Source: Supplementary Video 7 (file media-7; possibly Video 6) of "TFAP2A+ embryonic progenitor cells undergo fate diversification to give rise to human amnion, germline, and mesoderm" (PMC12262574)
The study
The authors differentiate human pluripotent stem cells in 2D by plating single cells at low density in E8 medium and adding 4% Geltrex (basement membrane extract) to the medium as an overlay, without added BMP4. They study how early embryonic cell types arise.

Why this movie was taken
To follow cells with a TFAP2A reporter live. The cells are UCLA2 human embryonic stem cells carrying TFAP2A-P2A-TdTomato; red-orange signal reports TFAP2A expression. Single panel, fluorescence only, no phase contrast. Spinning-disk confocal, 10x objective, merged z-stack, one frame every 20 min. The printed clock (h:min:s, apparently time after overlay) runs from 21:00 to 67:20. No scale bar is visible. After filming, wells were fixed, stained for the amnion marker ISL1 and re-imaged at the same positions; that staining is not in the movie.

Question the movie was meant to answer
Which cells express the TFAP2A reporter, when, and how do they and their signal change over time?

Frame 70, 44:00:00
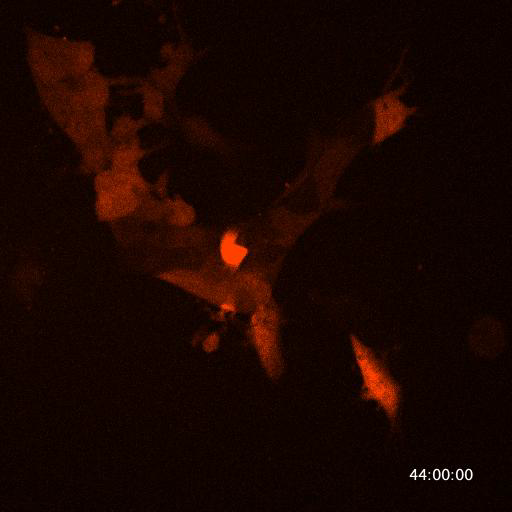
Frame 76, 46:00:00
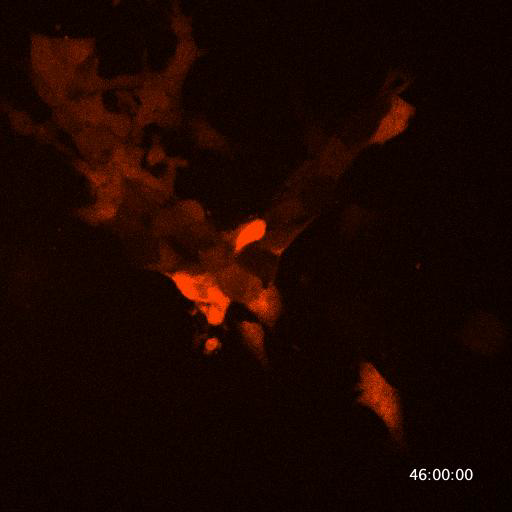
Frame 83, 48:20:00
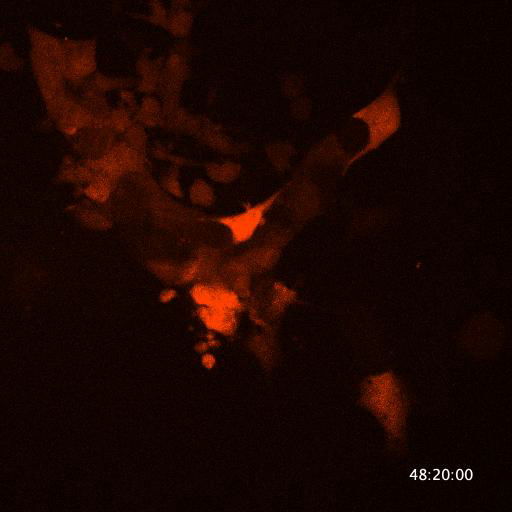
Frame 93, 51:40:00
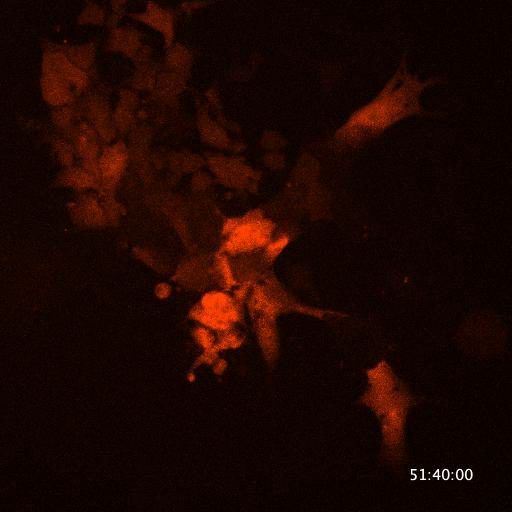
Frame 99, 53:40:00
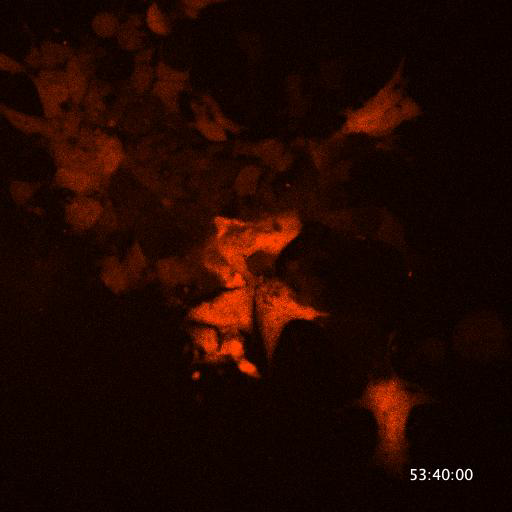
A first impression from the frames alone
Weak TFAP2A cells scatter out of the cord as their reporter peaks and falls, while strong cells stay together and flatten. Seen: until about 42 h the upper-left arm is a compact, smooth-edged cord. From about 43-44 h it becomes lacy. By 50-54 h it is a field of small separate cells, and weak cells also fill the gap between the arms. Strong cells at the junction instead stay in contact and end as a broad sheet. The summary measurement puts the weak cells' typical signal peak at 43-45 h, about when scattering starts. Known: TFAP2A marks progenitors with more than one possible fate, including amnion and primordial germ cell-like cells. Inference: the cord may be splitting into two programmes, with sustained TFAP2A in cohesive squamous cells and transient TFAP2A in cells that lose cohesion and disperse. Arrival of faint cells from elsewhere, dilution by division, or thinning could mimic the decline.

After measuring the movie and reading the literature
Dim cells scatter while bright amnion-like cells spread
In one filmed cell cord, dim reporter cells scatter from about 43-46 hours and dim clearly only after about 54 hours while bright cells merge into a sheet, which fits the paper's own account of early mesoderm leaving and amnion staying, although mesoderm was not stained in this field.

What is missing comes first. This is one cord in one field. Single cells could not be followed from cord to dispersed state (52 of 753 automatic tracks reached 3 h), and GATA6 was not stained here. Cell fate and cause are therefore inferred.

What is seen is a cord of human embryonic stem cells that splits into two behaviours. The weakly lit arm is smooth until about 43 h, opens at 44-46 h and is a field of separate cells by 51 h. Weak area outside its 42 h footprint rises from 1% at 42.7 h to 43% at 54.3 h. Meanwhile the junction nearly doubles in brightness, and its bright cells merge into a sheet.

Two parts of the first reading need narrowing. The reporter does not mainly fall as scattering starts. With a fixed number of brightest arm pixels, signal changes by 8% or less from 45.7 to 53.7 h and then drops about 36-48% by 63.7 h, in 12 of 12 settings. Against this, the very brightest pixels do lose 11-12% at the start, and the delay repeats in only 1 of 4 regions in two other movies: media-5 falls at once and one media-9 region never falls. And the bright cells do not stay together: they are in 7-13 pieces while the arm scatters, and mostly joined only from 53 h. Nor is scattering special to weakly lit cells, since unlit cord cells disperse too.

Bleaching and focus are unlikely before 64 h because the junction, measured the same way, stays high. Shape and division may contribute: an isolated bright cell dims by 44% and recovers without scattering.

Dispersal of weak cells recurs in 2 of 2 other long reporter movies; a brightening cluster in 1 of 2.

The source paper already gives the explanation. It reports EMT at about 44 h, first GATA6+ mesoderm-like cells from TFAP2A+ cells at about 47 h, and repression of TFAP2A once they leave. Fig. 5h draws sustained TFAP2A in amnion and a pulse in mesoderm. In this very field ISL1 marks part of the bright cluster. The lit fraction rises and falls, 15.6, 29.8, 9.7%. At day 3 GATA6+ cells lie outside the colony that holds TFAP2A+ cells. Beyond the source paper, the nearest one opened shows sustained TFAP2A in amnion-like cells and transient TFAP2A in the germ-cell path.

What is left is a delay in one arm, not reliably repeated and expected from a long-lived TdTomato. Tracked nuclei, GATA6 staining and a short-lived reporter would settle it.

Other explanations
1) Faint cells arriving from elsewhere (contributes; ~15% as main cause). A spindle cell lies in the gap by 34-37 h and gains weak signal later. Against: the arm opens in place with its bright cells still there. Not excluded cell by cell.
2) Loss of cohesion is general, not tied to weak TFAP2A (~60%, compatible with the main account). Reporter-negative cord cells also round up, pile and disperse at 53-57 h; the reporter-positive share of textured area goes 0.70 (53 h) to 0.41 (63.7 h) (rough measure). The paper has a TFAP2A-negative second wave.
3) Bleaching, focus or display (<5% for 54-64 h): the junction measured the same way stays high. Not excluded after 64 h.
4) Dilution by division, shape change or thinning (~35% as part of the fall): mitotic rounding is frequent, and an isolated bright cell dims by 44% and recovers without scattering. Against as sole cause: spreading bright cells brighten.
5) Scattering cells are PGC-like (<5%): the paper finds these in compact clusters.

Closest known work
Nearest: PMC12262574 (opened; source paper). Same split, same field, same EMT timing. Left over: only the measured time course in one arm, which did not repeat reliably.
PMC10203729 (opened, passages): in human embryoid bodies amnion-like cells maintain TFAP2A while it is transient in the germ-cell path; sequencing and staining, and the transient branch is germ cells rather than mesoderm.
PMC10326346 (opened, passages): basement membrane overlay in 2D with BMP4; a TFAP2A+ progenitor gives PGCLCs, amniotic ectoderm-like and presumably amniotic mesoderm-like cells; no live dispersal in the passages read.
PMC11272160 and PMC5547056: search abstracts only, not opened, no claim drawn.

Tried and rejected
Mask median as per-cell signal: rejected, it falls because faint area is added. Automatic tracking: 52 of 753 tracks reached 3 h, weak support only. Bleaching and focus: rejected for 44-64 h by the junction control. Fixed-pixel test in other movies: media-5 regions fall at once (27.2 to 13.6, and 25.4 to 15.0, between 41.7 and 49.7 h), the first then climbing back to 22; part of this may be cells leaving the region or passing the brightness cap, so it is not a clean test, but it does not reproduce the plateau. Media-9 upper region rises to 26.8 at 53.7 h and falls to 16.9 at 63.7 h, as here; media-9 lower region stays at 21.5-27.2. Whole-field weak medians there are nearly flat. 'Strong cells stay together': not supported before 53 h. Texture in the merge counts debris and piled cells, so its fractions are rough.

